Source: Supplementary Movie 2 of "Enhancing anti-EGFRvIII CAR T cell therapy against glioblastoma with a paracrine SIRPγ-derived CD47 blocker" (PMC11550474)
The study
The authors engineer human CAR T cells that recognise EGFRvIII, a tumour antigen found in some glioblastomas, and that also secrete SGRP, a protein that binds CD47. They test these cells against glioblastoma in culture and in mice, alongside T cells carrying a control CAR against CD19, with or without SGRP.

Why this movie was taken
It is one of a set of co-culture killing assays comparing four CAR T cell types on two tumour lines. Here the tumour cells are U251vIII, human glioblastoma cells made to express EGFRvIII, and the added T cells carry the control anti-CD19 CAR and secrete SGRP. Tumour nuclei express nuclear-restricted EGFP (green), used as a viability reporter; CAR T cells express mCherry (red). Brightfield and fluorescence are overlaid in a single panel. Tumour cells were plated 24 h before T cells were added. Incucyte imaging, 10X objective, every 4 h for 72 h. No clock or scale bar is shown; the effector-to-target ratio of this particular well is not stated.

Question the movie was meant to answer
What happens to the tumour cells and their green nuclear signal over time in the presence of these T cells?

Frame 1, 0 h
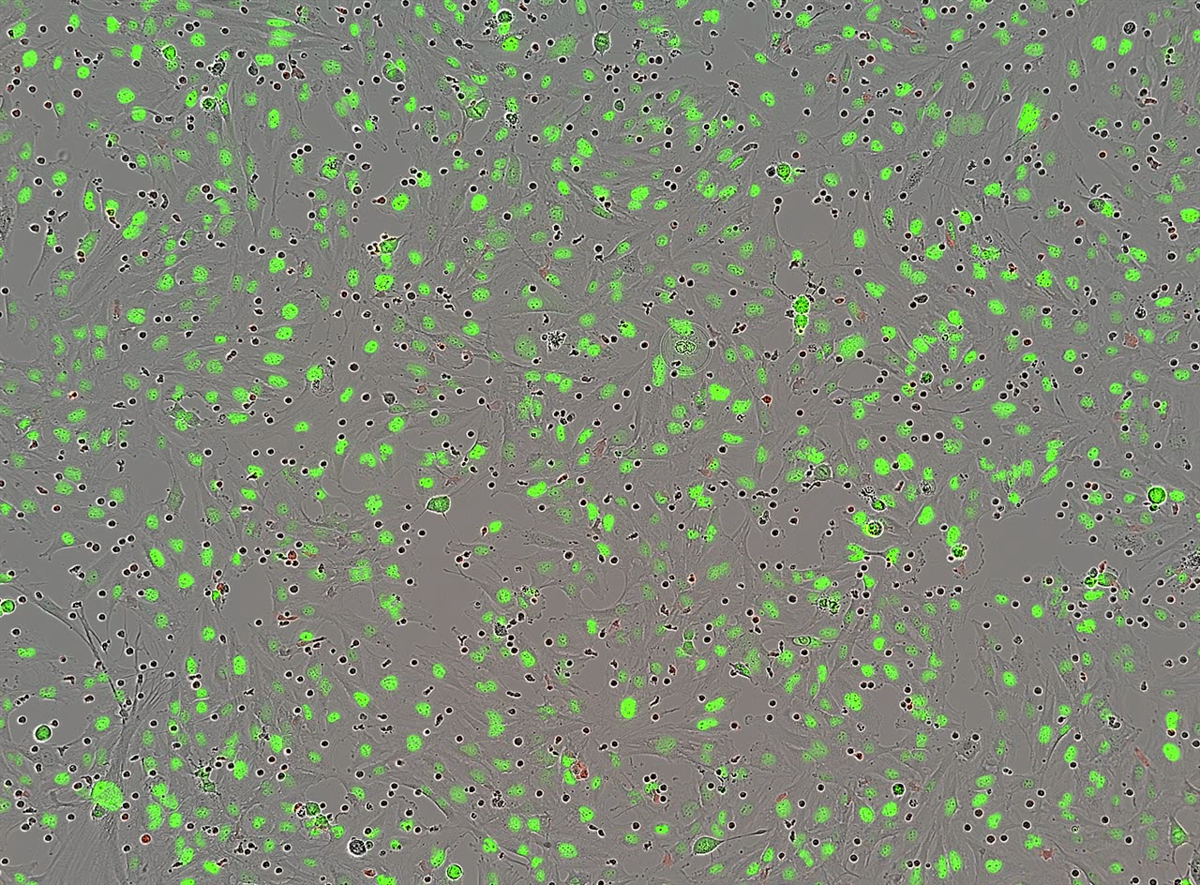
U251vIII glioblastoma cells form a living, adherent, not quite confluent layer: their bodies are flat and spread, with long processes overlapping neighbours and bare patches still open to growth. Nearly every one keeps nuclear EGFP, which needs continued expression and an intact nucleus, so its loss would report death. Its brightness varies, probably with reporter expression, and unlabelled spots inside many nuclei look like nucleoli. A few oversized nuclei suggest polyploidy, common in this kind of line. Scattered rounded EGFP-positive cells could be in mitosis or detaching, and one pair joined by a thin bridge looks like daughters finishing division.

The T cells are the many small, compact, mostly round cells dispersed singly over and between the tumour cells. Only some show mCherry, so expression is weak or not all carry the CAR. They have not gathered into the large clusters that activated T cells often form.

A CAR normally triggers perforin and granzyme release when it binds its antigen. Glioblastoma cells are not expected to carry CD19, so this CAR should lack a target. SGRP can bind tumour CD47, but blocking that signal mainly frees macrophages to engulf, and none were added. The experiment therefore probes antigen-independent effects: SGRP itself, or alloreactivity through native T cell receptors.

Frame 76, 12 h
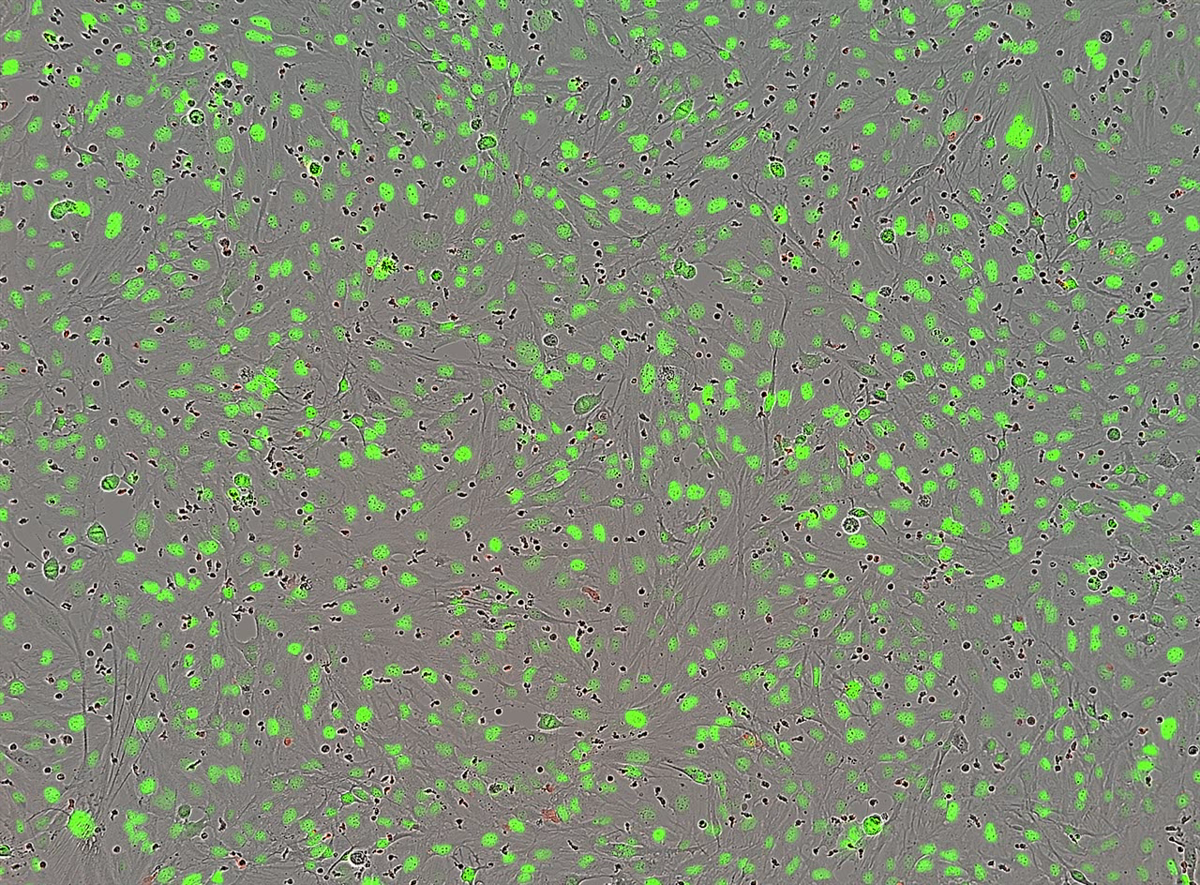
The glioblastoma cells keep growing and dividing: cell bodies and processes now cover most of the bare patches, and EGFP-positive nuclei are more crowded. Several rounded cells show a dark bar across diffuse EGFP, the pattern expected at metaphase: the nuclear envelope has broken down, releasing the reporter into the cell, while condensed chromosomes exclude it. Dimmer, spread-out EGFP in such cells therefore marks division rather than death, and many of the earlier rounded cells were probably mitotic too. Isolated granular, EGFP-poor cells look dead or dying, but they remain rare.

The T cells changed shape early. Round at the start, many were angular or elongated by 4 h and stay so, with shifted positions. They have probably settled, polarised and begun crawling over the tumour cells. T cells can do this through adhesion and chemokine cues without recognising antigen. They form only small, loose groups, and no spreading tumour loss surrounds them, so contact has not yet become effective killing.

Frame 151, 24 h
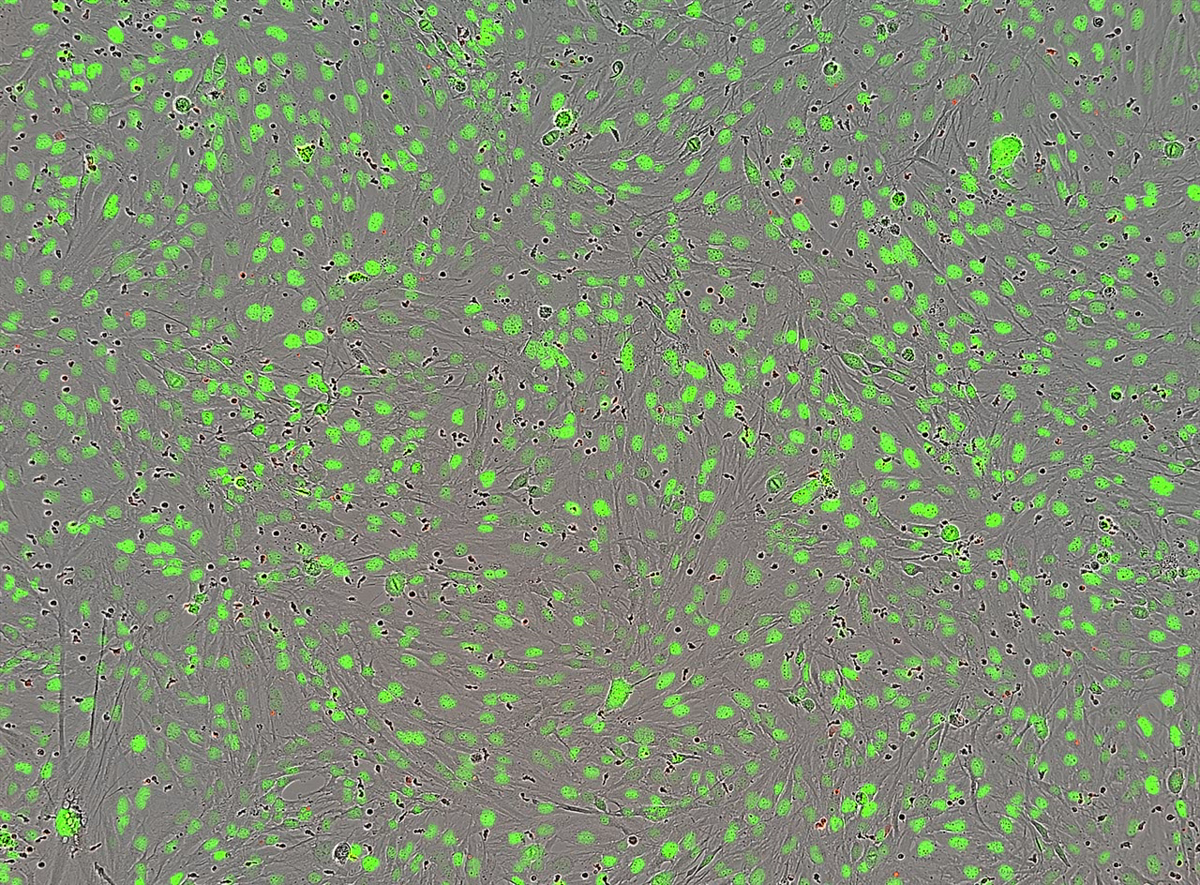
The glioblastoma cells have closed most of the remaining gaps and now form a nearly confluent sheet, with about 60% more EGFP-positive nuclei than at the start. Neighbours line up in swirling streams, as elongated adherent cells commonly do when crowding limits their spreading. Scattered metaphase cells persist through the interval, so proliferation still outpaces loss. Granular, EGFP-poor dying cells remain few and scattered, at a level that ordinary culture turnover could explain.

One giant, probably polyploid cell was spread until 16 h, then rounded up by 20 h and is still compact and strongly EGFP-positive. It may be attempting division or starting to die; retained EGFP does not settle which.

The T cells still change position and shape, so many are alive and motile, but they are thinning out: roughly a third fewer compact T cells are visible than at 0 h, probably through death or detachment without antigen stimulation. They have not expanded or formed large clusters, as antigen-stimulated T cells often do within a day or so, which fits a CAR without a target. A few do gather in knots, the clearest with about ten T cells crowded around one EGFP-positive cell at 20 h. That could be rare contact killing, perhaps through native T cell receptors, or attraction to a cell already in trouble. Any SGRP secreted has not produced obvious killing by itself.

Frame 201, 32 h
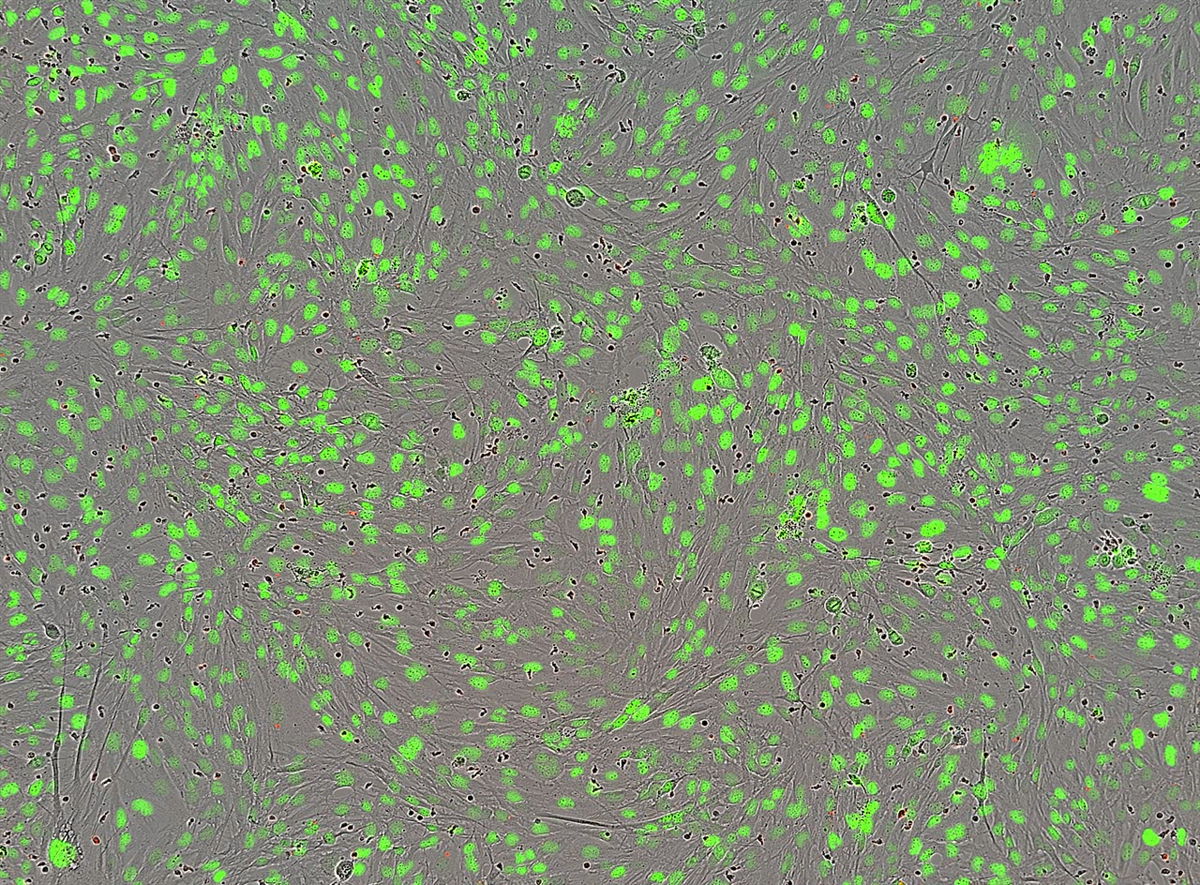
The glioblastoma sheet stays confluent and keeps dividing, but slightly more of its cells are now breaking up. New granular, blebbing clusters appear at several separate places, some still holding EGFP fragments, so reporter loss lags behind death here. At one site, a very large cell and a neighbour showed mitotic bars at 28 h; by 32 h granular debris and a small gap lie there. They may have died in or soon after division, though a 4 h interval cannot prove it.

The giant rounded cell has resolved differently: by 28 h it was flattening, and it now holds a cluster of bright nuclear lobes. It probably entered mitosis and left it without dividing properly, which re-forms many nuclei in one cell and favours the earlier "attempting division" reading.

Most T cells remain scattered and their number keeps falling, without expansion or large clusters. At a few of the dying sites, however, several T cells crowd onto blebbing, EGFP-positive tumour cells. Some of these deaths may therefore be T cell kills, probably not through the CAR, or the T cells may be drawn to cells already dying. Other sites show little T cell contact, which fits crowding and faulty mitosis.

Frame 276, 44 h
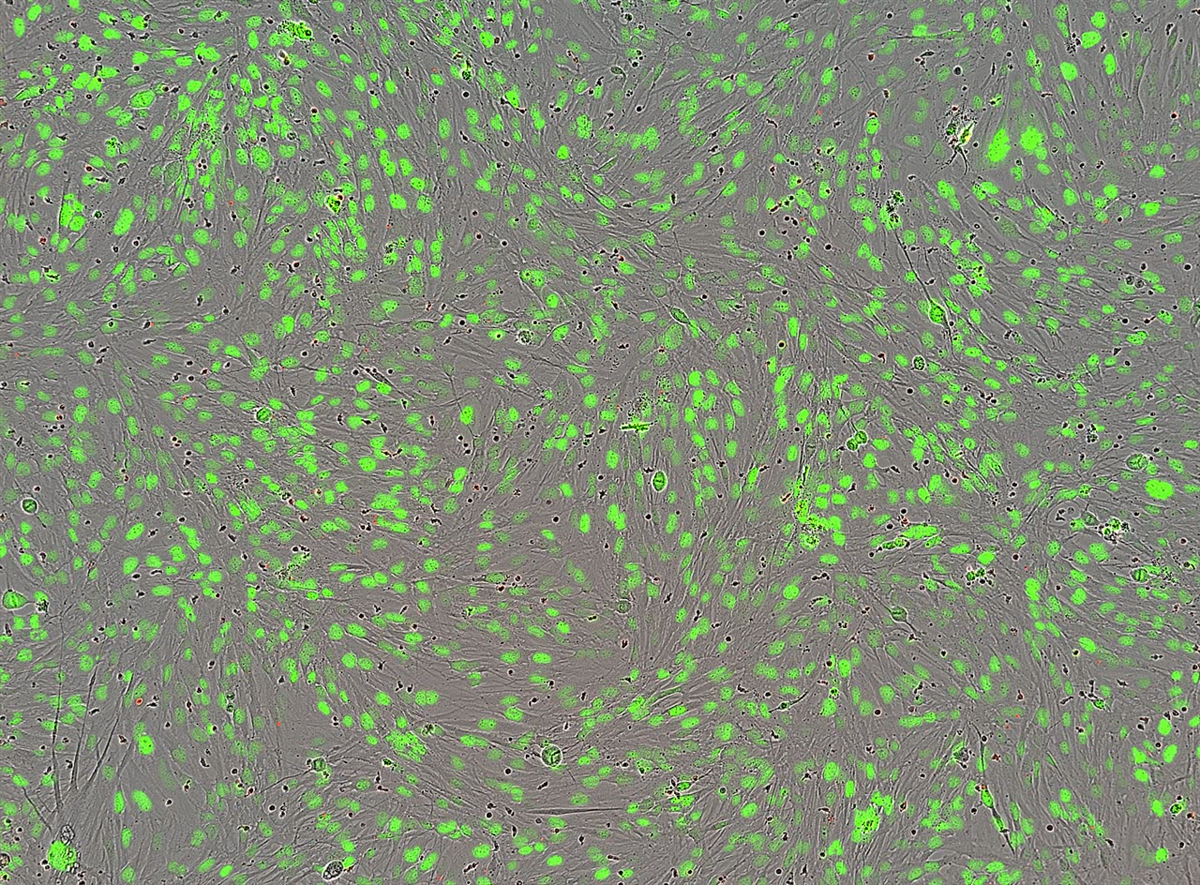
The glioblastoma sheet is holding itself together: division and movement replace the few cells lost, so nuclear EGFP stays widespread, although nuclear number is now rising only slowly. Metaphase cells persist throughout, and the small gap left by the earlier deaths has largely filled, leaving a bright remnant among intact neighbours. One tumour cell migrates along its long process, its EGFP-positive body advancing steadily over 12 h.

Death stays scattered. A branched cell retracts its processes by 40 h and becomes granular by 44 h. One rounded, granular cell keeps its place for all 12 h, far longer than a normal mitosis, so it is probably arrested or dying.

The giant cell's lobes have separated into two clusters, so partial chromosome segregation occurred; whether it split into two cells is unclear, and failed division should stay tentative.

T cells keep dwindling, to about half their starting number or fewer, and many look small and round, as expected if they weaken without antigen. A few still gather on single tumour cells: several ring one EGFP-positive cell at 36 h, and others ring a rounded cell that has become two lobes by 44 h. These contacts may include real kills, but too few to thin the sheet.

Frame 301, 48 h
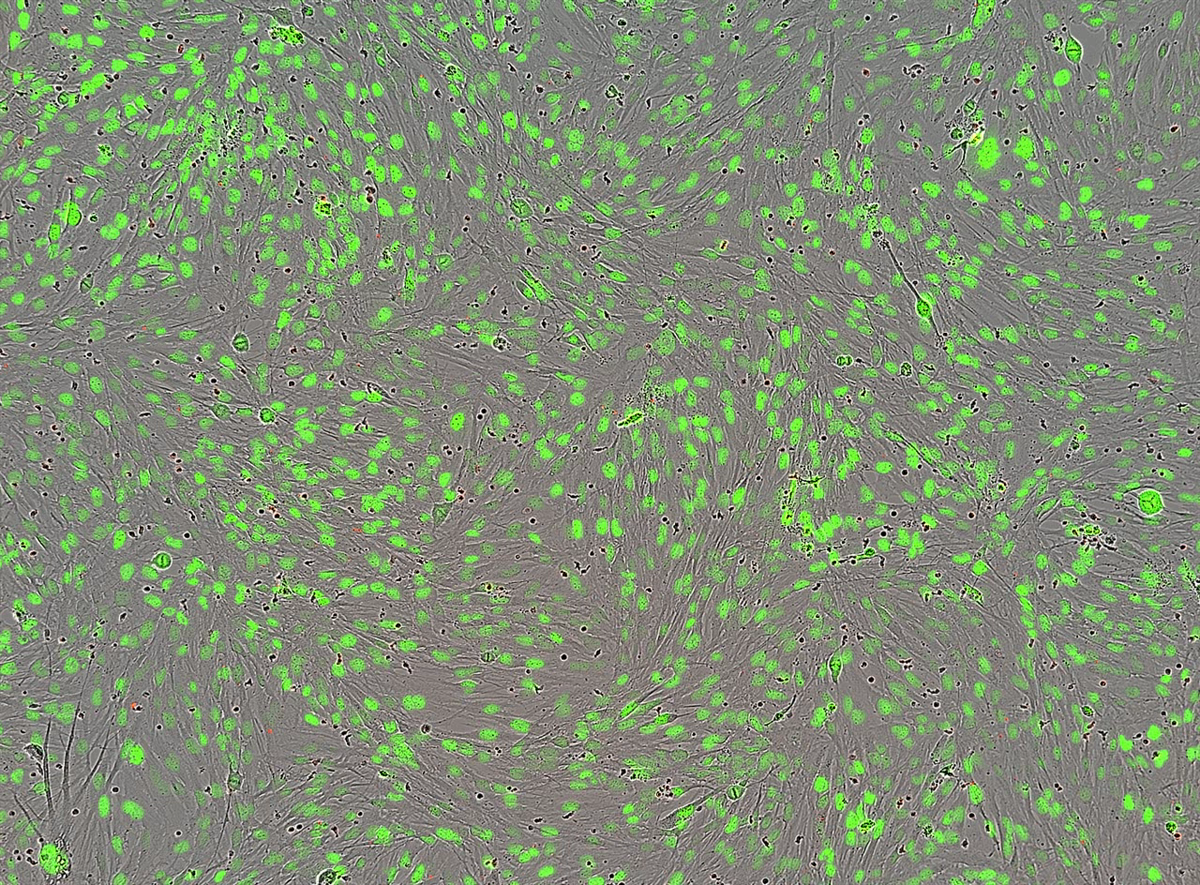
The glioblastoma cells are still cycling at confluence, and one abnormally large cell has just entered a faulty-looking mitosis. At 44 h it was flat with an oversized EGFP-positive nucleus; now it has rounded up, with EGFP spread through it around a dark, three-armed figure. That shape suggests chromosomes lined up between three spindle poles, probably because a polyploid cell carries extra centrosomes. Such divisions often missegregate chromosomes, so they offer a T cell-independent source of some of the scattered deaths.

Ordinary division continues too: cells with single metaphase bars appear in several regions, and a rounded daughter pair from 44 h seems to have flattened back into the sheet. The giant cell's two nuclear clusters remain side by side, unresolved.

The migrating cell's steady advance has stopped; its body has shifted slightly back and its trailing process is shorter and thicker, while nuclear EGFP persists.

The two-lobed cell ringed by T cells at 44 h has given way to granular, EGFP-bearing fragments with T cells beside them, so T cell contact preceded at least one local loss, though the cell may already have been failing in mitosis. Most T cells stay scattered and sparse, and the sheet shows no broad EGFP loss, so there is still no sign of effective killing.

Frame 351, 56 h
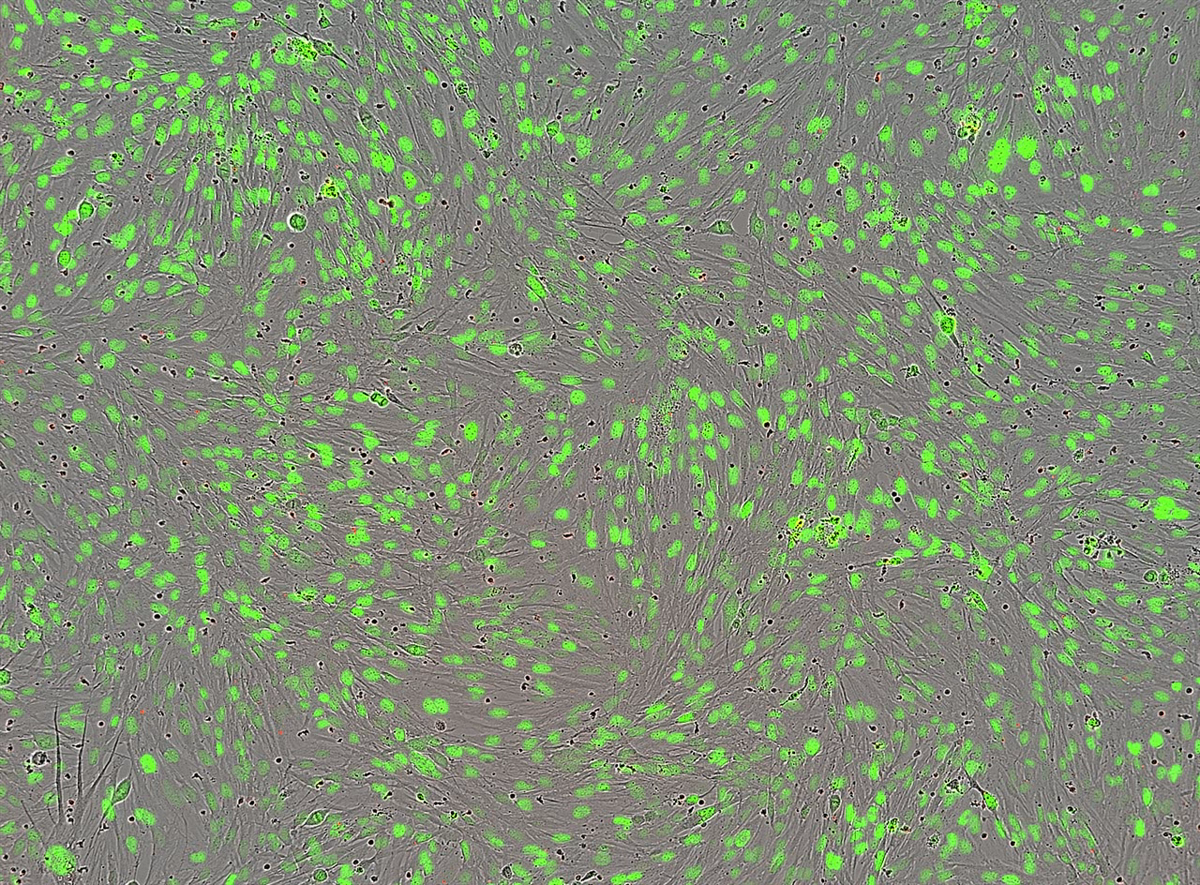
The large cell with the three-armed chromosome figure has left mitosis alive but apparently without dividing cleanly. By 52 h it had flattened and re-formed bright EGFP-positive lobes, which still sit in one tight cluster at 56 h. Nuclear envelopes probably closed around separate chromosome groups after incomplete segregation and failed cytokinesis, though cell borders are too faint to prove it. Faulty mitosis therefore need not kill promptly here: the earlier giant cell's two nuclear clusters also remain bright.

Elsewhere, the metaphase cells seen at 48 h have mostly flattened back into the sheet while others round up, so division continues at confluence. Death remains local: one branched, granular cell has collapsed into a compact cluster, and a patch with intact nuclei at 48 h now contains EGFP-bearing fragments. Neighbours still cover the surrounding area.

The migrating cell has shortened and rounded but keeps EGFP, so it could be entering division or failing. T cells have fallen well below half their starting number and show no expansion. One lasting knot still sits on a blebbing, EGFP-positive cluster, but no tumour loss spreads from it.

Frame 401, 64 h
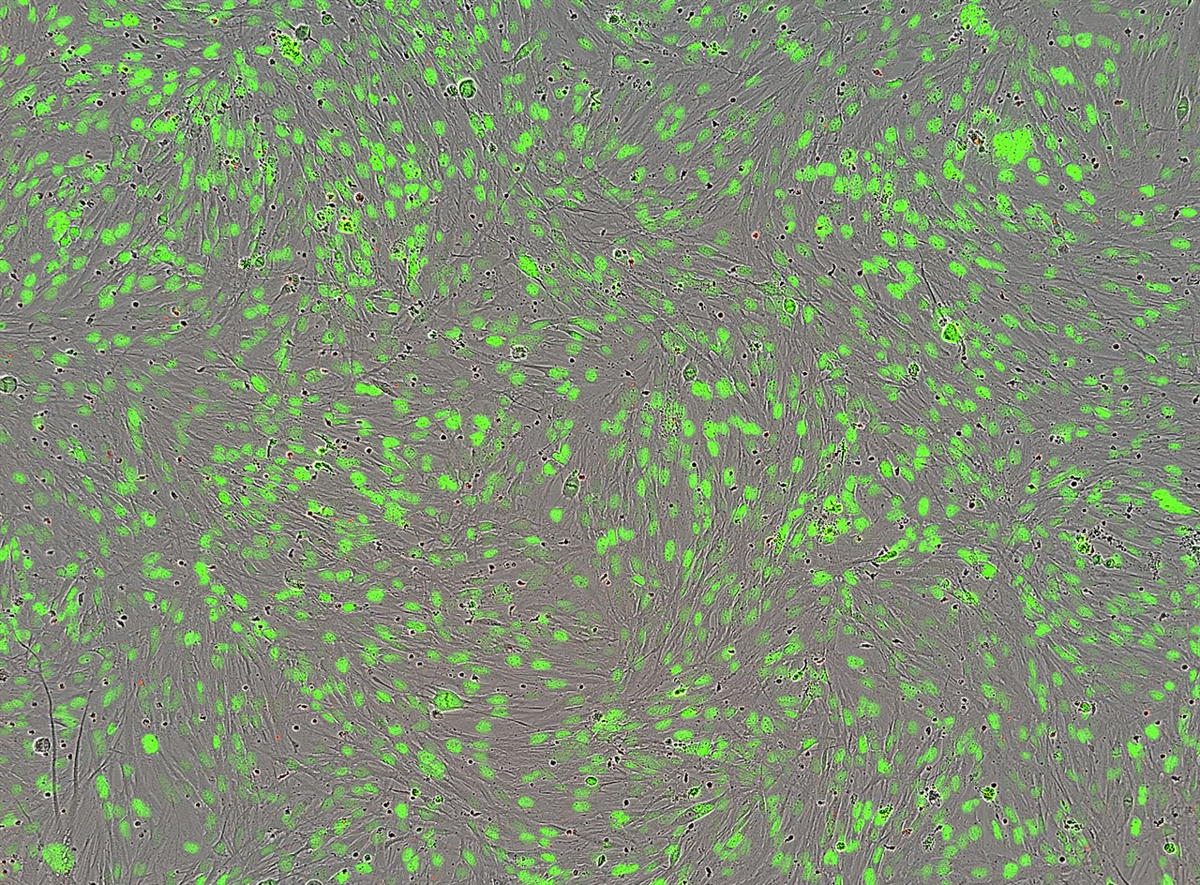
The earlier giant cell now looks like a single multinucleated cell. Its two EGFP-positive nuclear clusters, separate at 56 h, were touching by 60 h and form one compact rosette at 64 h. Nuclei gathering like this probably share one cytoplasm, where microtubules and motors can draw them around a common centre. That strengthens the failed-division reading, although faint cell borders cannot exclude two daughters having rejoined.

Elsewhere, the paired mitotic-looking cells of 56 h have flattened, and new rounded cells, some with metaphase bars, appear in several regions, so cycling continues. The formerly migrating cell is still rounded and EGFP-positive after 8 h and keeps its process, making normal division less likely than stress or arrest.

Small granular clusters are slightly more numerous, but neighbours still cover the ground around them. The cluster left by the branched cell, granular since 44 h, has now lost most of its EGFP, so at this site the dead cell took roughly 20 h to shed the reporter. T cells are now sparse as well as small, with no visible expansion; the few still gathered on old debris do not amount to broad killing.

